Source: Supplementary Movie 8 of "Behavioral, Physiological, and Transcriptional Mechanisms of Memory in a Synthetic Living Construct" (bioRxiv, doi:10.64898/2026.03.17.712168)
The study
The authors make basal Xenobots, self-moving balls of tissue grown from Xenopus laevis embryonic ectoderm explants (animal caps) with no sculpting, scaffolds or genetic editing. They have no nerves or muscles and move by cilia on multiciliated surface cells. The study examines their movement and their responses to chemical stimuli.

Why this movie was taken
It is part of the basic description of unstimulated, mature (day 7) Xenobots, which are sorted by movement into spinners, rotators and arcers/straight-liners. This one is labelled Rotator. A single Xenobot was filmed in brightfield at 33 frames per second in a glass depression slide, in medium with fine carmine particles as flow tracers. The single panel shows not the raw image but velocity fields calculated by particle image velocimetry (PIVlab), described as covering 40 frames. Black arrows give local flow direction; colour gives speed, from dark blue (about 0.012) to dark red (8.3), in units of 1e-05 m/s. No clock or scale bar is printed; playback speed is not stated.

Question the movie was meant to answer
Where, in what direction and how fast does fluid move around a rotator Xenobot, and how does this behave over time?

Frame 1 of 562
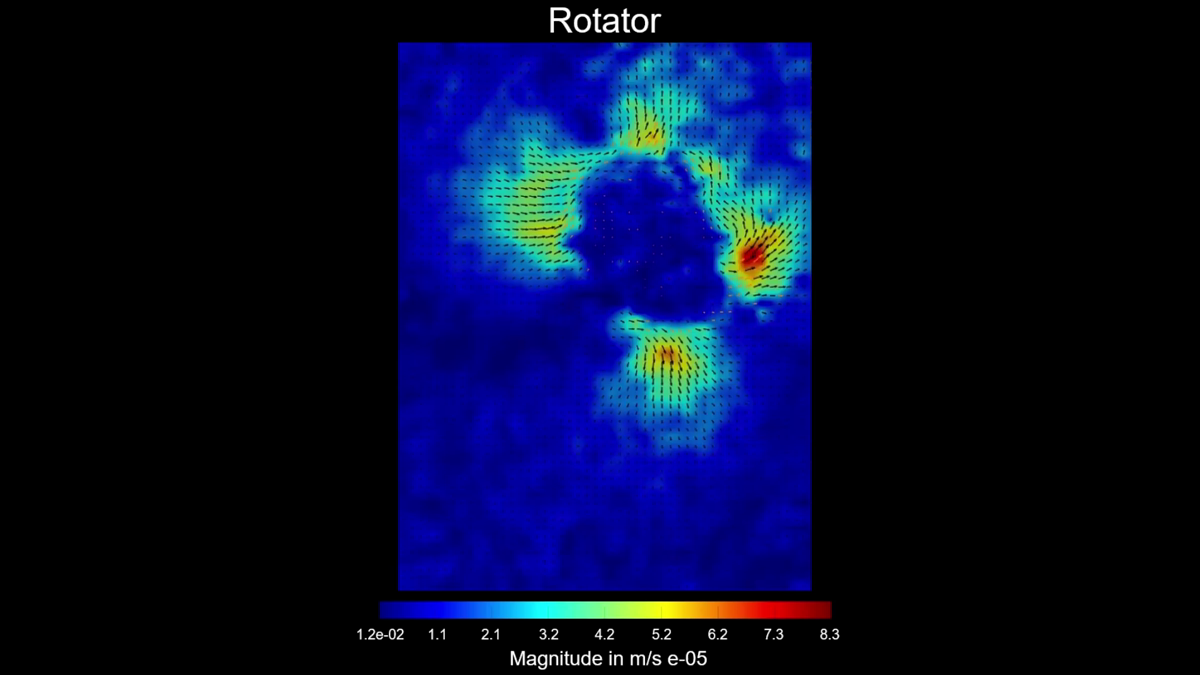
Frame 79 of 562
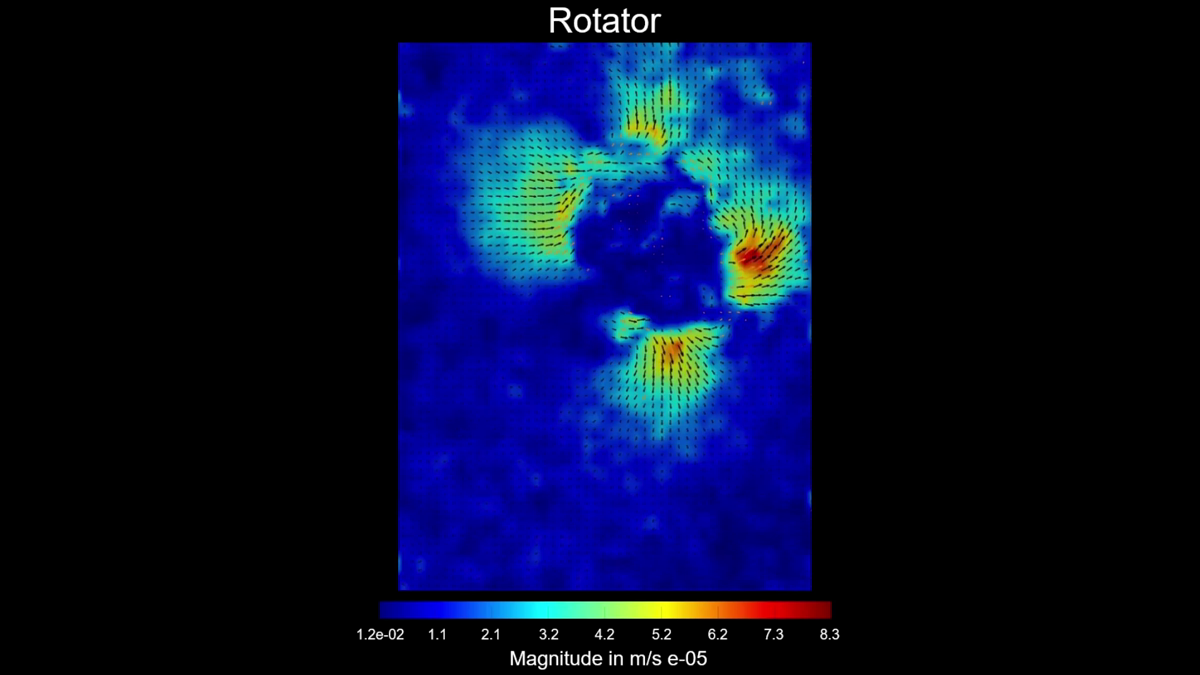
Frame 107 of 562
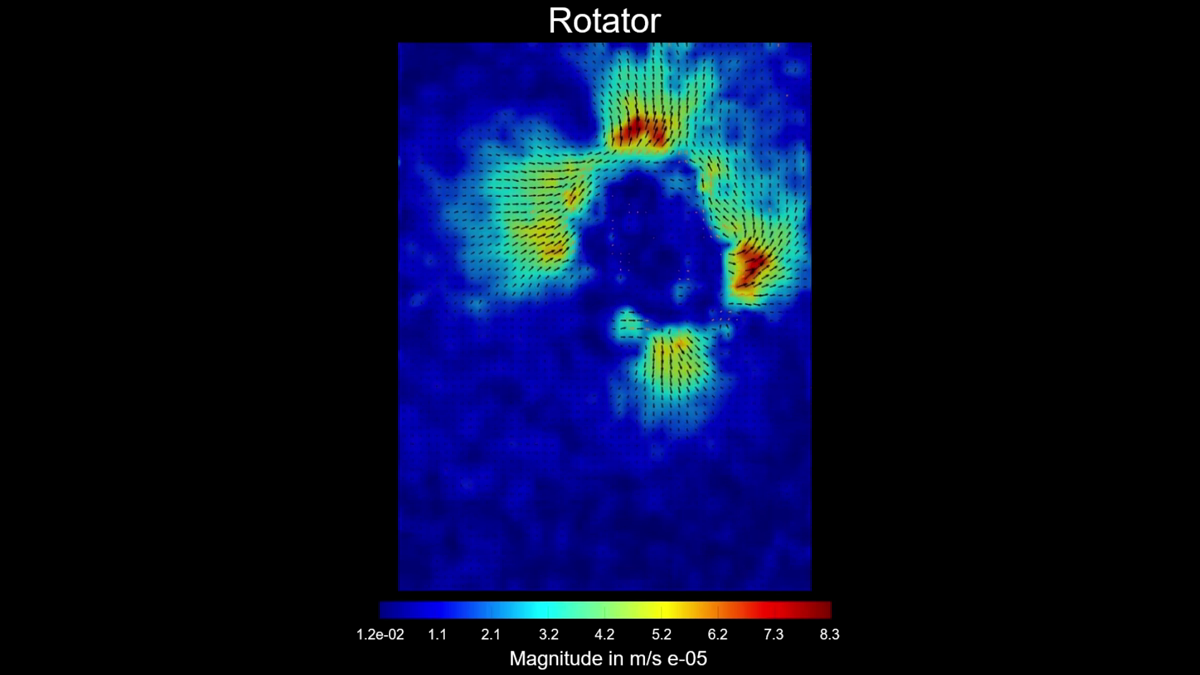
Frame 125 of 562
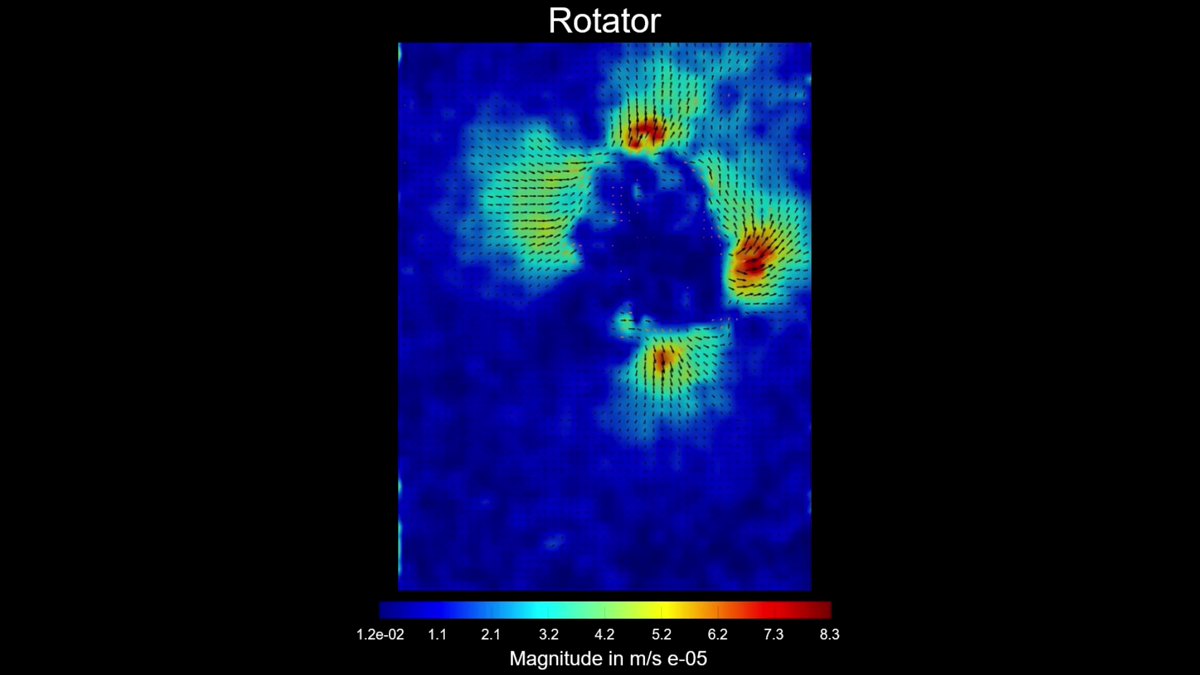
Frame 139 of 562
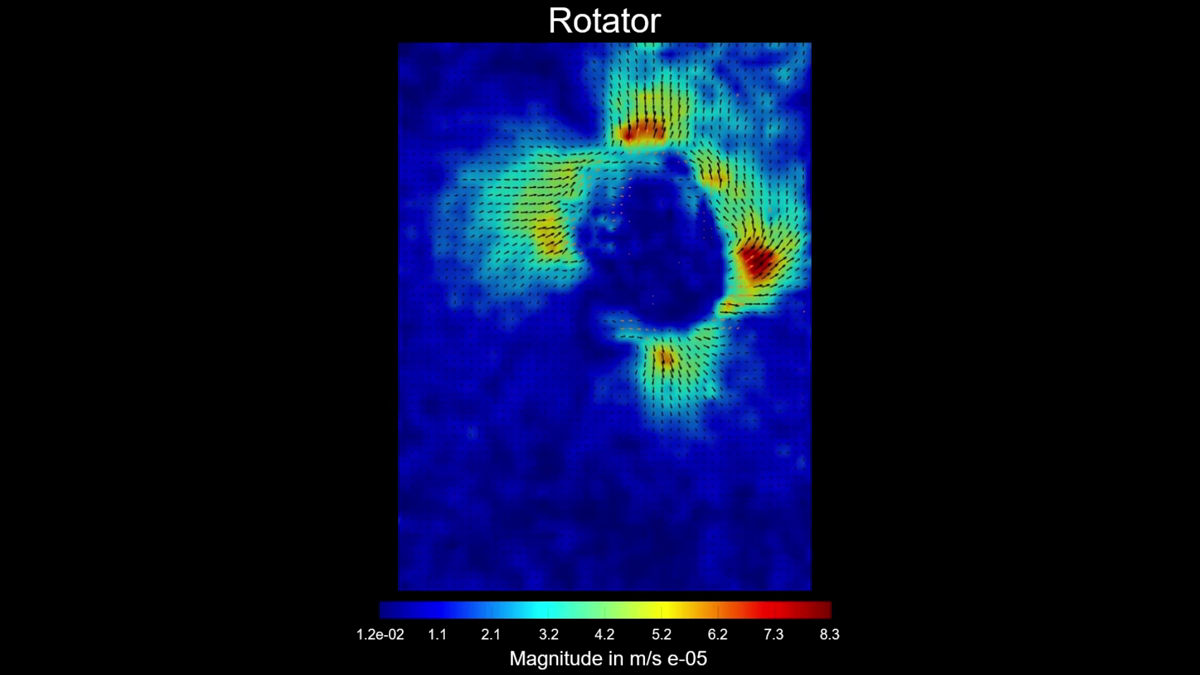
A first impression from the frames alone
The outward jets may be collision zones between opposed surface streams rather than patches that push outward. Seen: the upper jet lies between a left-shoulder stream running into it and flow along the upper right flank. The lower jet is joined by the lower left corner stream, which runs along the underside and then bends outward. The lower jet's peak often sits slightly off the surface (frames 1, 125, 401). Established knowledge: ciliary carpets drive water mainly along the surface, and water meeting from two sides must leave it. Inference: the jets could mark borders between domains of differently polarised multiciliated cells. The cells at the jet base would then not be the main drivers, and small changes in either stream would move or split the jet. This is an alternative to the notes' picture of each sector as its own pump. Against it, the shoulder and corner streams sometimes weaken while their jets persist (frames 229, 319, 369).

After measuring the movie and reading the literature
One of three Xenobot jets looks like collision
Around one self-moving ball of frog skin cells, one of three outward water jets sits where two opposite surface streams meet, while at the lower jet the near-surface water runs the same way on both sides, so that jet is not a head-on collision in the imaged plane.

The question is whether a rotator Xenobot's outward jets are patches of cilia pushing water outward, or places where two streams hugging the surface collide and must leave it. The decisive tests (removing a stream, imaging cilia orientation, resolving depth) cannot be run on these files; what follows is geometry in one plane of one rotator.

The movie is a slide show of about 39 PIV fields. The named streams are there: a left-shoulder stream toward the upper jet, an opposing stream on the upper right flank, and a corner stream entering the lower jet. But to the right of the lower jet the arrows also point right, away from it. A collision needs the opposite.

I repeated the velocimetry on the raw tracer video of the same Xenobot, Movie 7, in the body's own frame. The four sectors reappear, fixed to the body in the pooled map over about 117 degrees of turning. The upper jet lies between opposed streams, +1.59±0.29 and -0.74±0.30, opposed in 6 of 6 time blocks. The lower jet has -0.91±0.05 and -0.89±0.12, the same direction in 6 of 6. Net sideways supply is -0.04 to +0.03 of the lower outflow. For the upper jet it is 0.36 and 0.54 in the two blocks where outflow was well measured.

Several results count against a tidy story. In the other four blocks upper outflow almost vanished; debris and the panel edge may explain this, but I did not test it. Closest to the surface, flow at 93-98 degrees points inward. The right jet shows a small lab-frame reversal 8 pixels out, though its borders agree in direction. The lower stream slows into its jet before speeding up again. Automatic arrow reading failed its control.

So collision is supported, not proven, for 1 of 3 jets, and rejected in the imaged plane for the lower one. Because water is incompressible, lower and right jets must draw from above or below (inference): meeting streams over unseen faces, a stream leaving a curved rim, or local pumping. Even at the upper jet, a local pump could pull the streams in.

In other individuals the arcer's main thrust lies at a reversal but its other outflow peaks do not; the spinner's main thrust is one-sided with a weak reversal at its margin: 2 of 5 main jets in all.

The paper plots the field in Figure 2C and describes multiple thrusts, some opposing; in the passages read it does not discuss convergence. Neighbouring ciliary domains with different beat directions are known in brain ventricles, and Xenopus multiciliated cells push along the skin. This is a new case of familiar physics.

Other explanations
1. All named outward jets are in-plane collisions (first reader): for, upper jet geometry; against, lower jet same direction in 6 of 6 blocks, supply -0.04 to +0.03. About 4%.
For the lower and right jets, roughly: 2. streams meeting over the top or bottom face, compatible with missing in-plane supply, no depth data, 40%. 3. one stream slowing and leaving a curved rim, drawing water from above and below; fits the slowing at the lower jet, 35%. 4. local outward-pumping patch; not excluded, though ordinary Xenopus multiciliated cells act as a lateral force with flow parallel to skin, 20%. 5. PIV artefact; four sectors are reproduced with other windows, but the innermost layer and late upper blocks may be affected, 5%.
For the upper jet, a local pump drawing the two streams toward itself by suction remains possible: opposed inflow alone does not give the cause. The off-surface peak and the weak correlations do not separate the rivals (normal flow vanishes at any wall).

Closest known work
Nearest opened: PMC11870595 (passages): brain-ventricle ciliated cells form domains with distinct beat orientation and local microflows that change direction abruptly; same idea, but wall-attached tissue and no outward-jet test. What is left as new is only the per-jet tangential/flux description of one free-moving Xenobot. PMC7616087 (opened, passages): Xenopus multiciliated cells act as lateral forces, flow becomes parallel to skin; no convergence. PMC13319206 (opened by keyword): black coral; no matching passage. Abstracts only: PMC7200650 (coral ciliary vortices), PMC5070036 (squirmers with swirl), PMC10811512 and PMC12015265 (Anthrobots; basal Xenobots). That converging surface flow must leave the surface is established fluid mechanics.

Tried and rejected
Arrow-direction extraction from Movie 8 failed its positive control (left inflow direction wrong) and is not used. Brightness threshold caught only the rim, replaced by tracked watershed. Panel-coverage check returned 1.00 everywhere and is uninformative, so the debris/edge explanation for late upper blocks is untested. Colour-bar decoding failed once, fixed in a check. Off-surface peak and covariation rejected as discriminating. Absolute speeds from Movie 7 not converted (scale and playback rate unknown). Arcer map has edge artefacts; only its near-surface profile is used.

